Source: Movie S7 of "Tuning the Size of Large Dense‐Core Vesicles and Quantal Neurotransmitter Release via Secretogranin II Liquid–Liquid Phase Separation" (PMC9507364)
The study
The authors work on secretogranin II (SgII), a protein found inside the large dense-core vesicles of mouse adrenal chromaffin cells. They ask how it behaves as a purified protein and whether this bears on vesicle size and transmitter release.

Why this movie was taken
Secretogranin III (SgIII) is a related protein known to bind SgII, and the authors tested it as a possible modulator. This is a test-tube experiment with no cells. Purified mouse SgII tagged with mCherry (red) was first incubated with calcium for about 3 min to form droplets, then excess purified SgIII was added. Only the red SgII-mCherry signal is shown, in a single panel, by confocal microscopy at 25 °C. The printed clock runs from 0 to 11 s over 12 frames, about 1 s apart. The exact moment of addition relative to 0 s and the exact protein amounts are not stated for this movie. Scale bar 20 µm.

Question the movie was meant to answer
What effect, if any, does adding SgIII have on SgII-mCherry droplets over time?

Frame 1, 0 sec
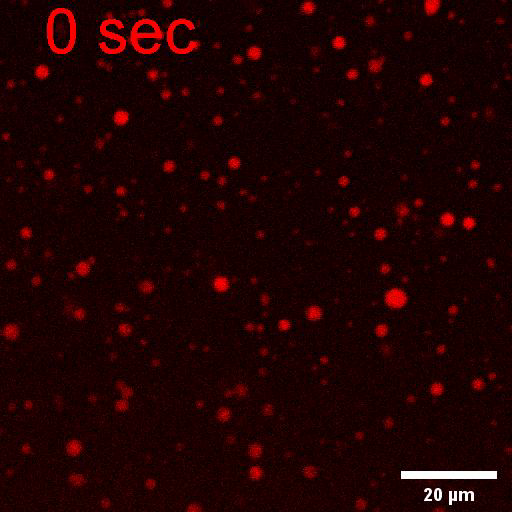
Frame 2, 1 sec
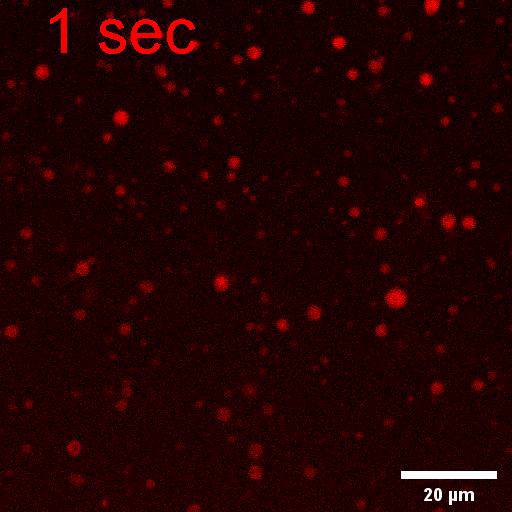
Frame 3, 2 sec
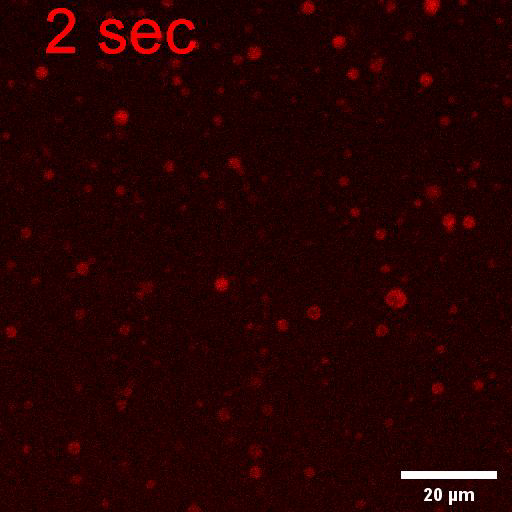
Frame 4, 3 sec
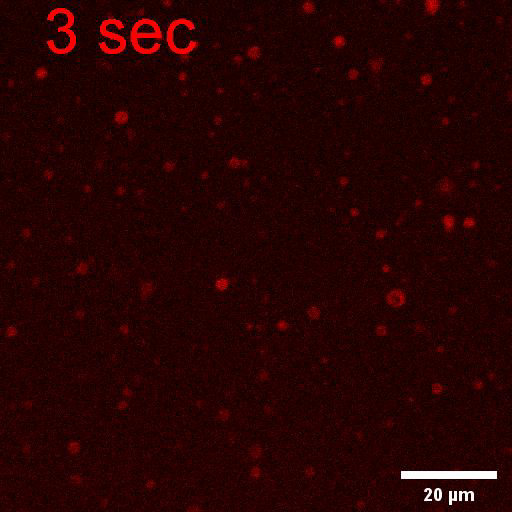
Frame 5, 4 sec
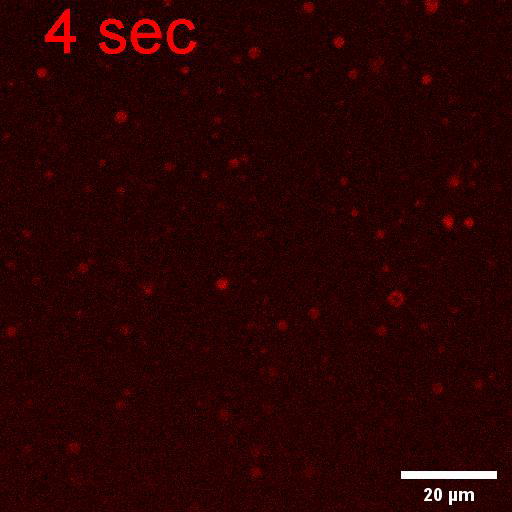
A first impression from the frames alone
One condensate travels steadily up and right and slows to a stop while its neighbours stay fixed: a decaying flow past adherent droplets. Seen: linking positions frame to frame, a dim droplet appears to move about 4 µm in the first second, then roughly 3.5, 3, 2 and 2 µm per second. From 5 to 7 s it is nearly still. The bright pair beside it, the largest condensate and a small droplet it passes at 1 s barely move. Established: a micrometre-scale droplet in a water-like buffer should diffuse less than about 1 µm per second, so a sustained, one-directional, slowing path is not Brownian. Inference: added solution is probably still flowing and settling, most droplets are probably stuck to the glass, and this one was free until it came to rest. The earlier argument that steady positions mean little flow is then weak. The path has an upward component, like the later collapse, so flow may help set up the dissolving gradient. The droplet is also among the last in this region, and its passage over a small neighbour without fusing suggests different heights.

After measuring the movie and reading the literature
Loose droplets drift past droplets that stay put
While most of the brighter protein droplets stay put, seven that could be tracked all drift toward the upper right at about 1 to 4 micrometres per second, most likely because moving liquid carries droplets that are not stuck to the glass.

What could not be tested comes first: there are no beads, depth series, passivated glass or buffer-only recording. The movement is measured; flow and adhesion are inferred.

Most brighter SgII-mCherry droplets keep their place as they fade: 70 of 96 are matched within 3 px in both of the next two frames, and 102 of 184 when faint ones are included. The reader's droplet does not. Fits follow one isolated spot up and right in steps of 3.94, 3.59, 2.87, 2.01, 1.95, 0.53 and 0.52 µm (visible). Matched neighbours show no net shift, which excludes stage drift, and 13.9 µm in 5 s is several times the Brownian estimate.

It is not alone. A direction-blind search found seven trackable droplets, this one included, and 7 of 7 go up and right; scrambled positions gave 0.085 tracks per run. That is strong evidence against different droplets entering focus in turn. The slowing is less general: 6 of 7 end slower than they begin, but only 3 of 7 slow at every step.

A flow carrying loose droplets past attached ones fits best. Movie 3, with nothing added, also has a directed drift that falls with time, though several times slower. Movie 5 speaks against a simple addition flow: after hexanediol there is no early common direction, and a weak upward drift grows. The source of the flow, addition or convection, is therefore open. So is the droplet's stop, since hardly any movers survive beyond 5 s.

The proposed link to dissolution is not supported. Droplets vanish later toward the top at an apparent 36 µm/s, whereas tracked droplets travel diagonally at about 1-4 µm/s. Faster flow higher up was not seen and cannot be excluded.

Chemical propulsion is the interesting rival. Condensates can swim at µm/s toward dissolving conditions (PMC11082165). These move away from the side that dissolves first, so that form is disfavoured; diffusiophoresis is not excluded (PMC10402192).

Fig. 6B appears to be a crop of this movie and contains the moving droplet at three positions, unmarked and unmentioned. Its 40 µm bar disagrees about fourfold with the movie bar, while its enlarged row agrees with the movie. Fig. S8 gives only fading and intensity.

Adhesion to glass (PMC11145189) and flow dragging particles (PMC9682619) are known. The finding is real but ordinary: a reminder that fixed-position intensity traces should exclude droplets that move.

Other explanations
1. Solute-driven movement (Marangoni/dialytaxis or diffusiophoresis), about 15%. Test needed: a known SgIII gradient with tracer beads; not possible here. For: condensates swim at µm/s and a gradient is likely. Against: dialytaxis predicts motion toward dissolving conditions, yet 7 of 7 move with an upward component, away from the side that empties first (bottom half 19 of 66 detected spots at 5 s, 5 of 42 at 6 s, 0 of 20 at 7 s); directed drift occurs in Movie 3 with no agent added. Diffusiophoresis of either sign is not excluded.
2. Evaporative or thermal convection (part of the 75%): about 1 µm/s is typical of experiments on evaporating sessile drops; the growing drift in Movie 5 suits it better than addition flow.
3. Different droplets entering focus in turn (reader's refuter), under 3%: one isolated spot, 7 parallel tracks against 0.085 expected. Frame rate remains 1 per s.
4. Brownian motion, under 1% for the named droplet: size and shared direction.
5. Stage drift, under 1%: no net shift of matched droplets.
6. Scaling, bleaching or compression change contrast but cannot move a spot 14 µm.

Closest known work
Nearest: PMC11082165 (opened, passages): BSA condensates pinned on one coating, swimming at about µm/s on another, toward conditions favouring dissolution. Same: pinned versus mobile condensates, µm/s, solute gradient. Differs: here motion is away from the side that dissolves first, and no gradient was controlled.
PMC10402192 (opened, passages): salt-gradient diffusiophoresis of condensates, delaying dissolution of trailing ones. Differs: controlled salt gradient; without it tracks have no directional bias.
PMC11145189 (opened, passages): condensates adhere to glass but move freely on Pluronic-coated glass. Same: adhesion decides mobility. Differs: no flow analysis.
PMC9682619 (opened, passages): evaporation-driven flow drags suspended material; about 1 µm/s measured. Differs: no condensates in passages read.
PMC10586374 (not opened): droplets wet and spread on slides and tubes.
What is left as new: only that it occurs in this SgII/SgIII assay.

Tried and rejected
Stage drift and chance linking rejected. My first count of about ten movers was by eye on the colour composite; replaced by 7 from a direction-blind search. Rayleigh p about 1e-9 for 53 links is optimistic because links share droplets. Cross-correlation peaks for steps 6-7 lie at the search edge and were discarded. The track at the biggest droplet is peak splitting. Mobile links require steps of 0.94-4.5 µm, so link speeds are biased and include chance pairs (4.6 of 13 at step 1). An early-minus-late contrast for Movie 3 returned no number; its slope did.

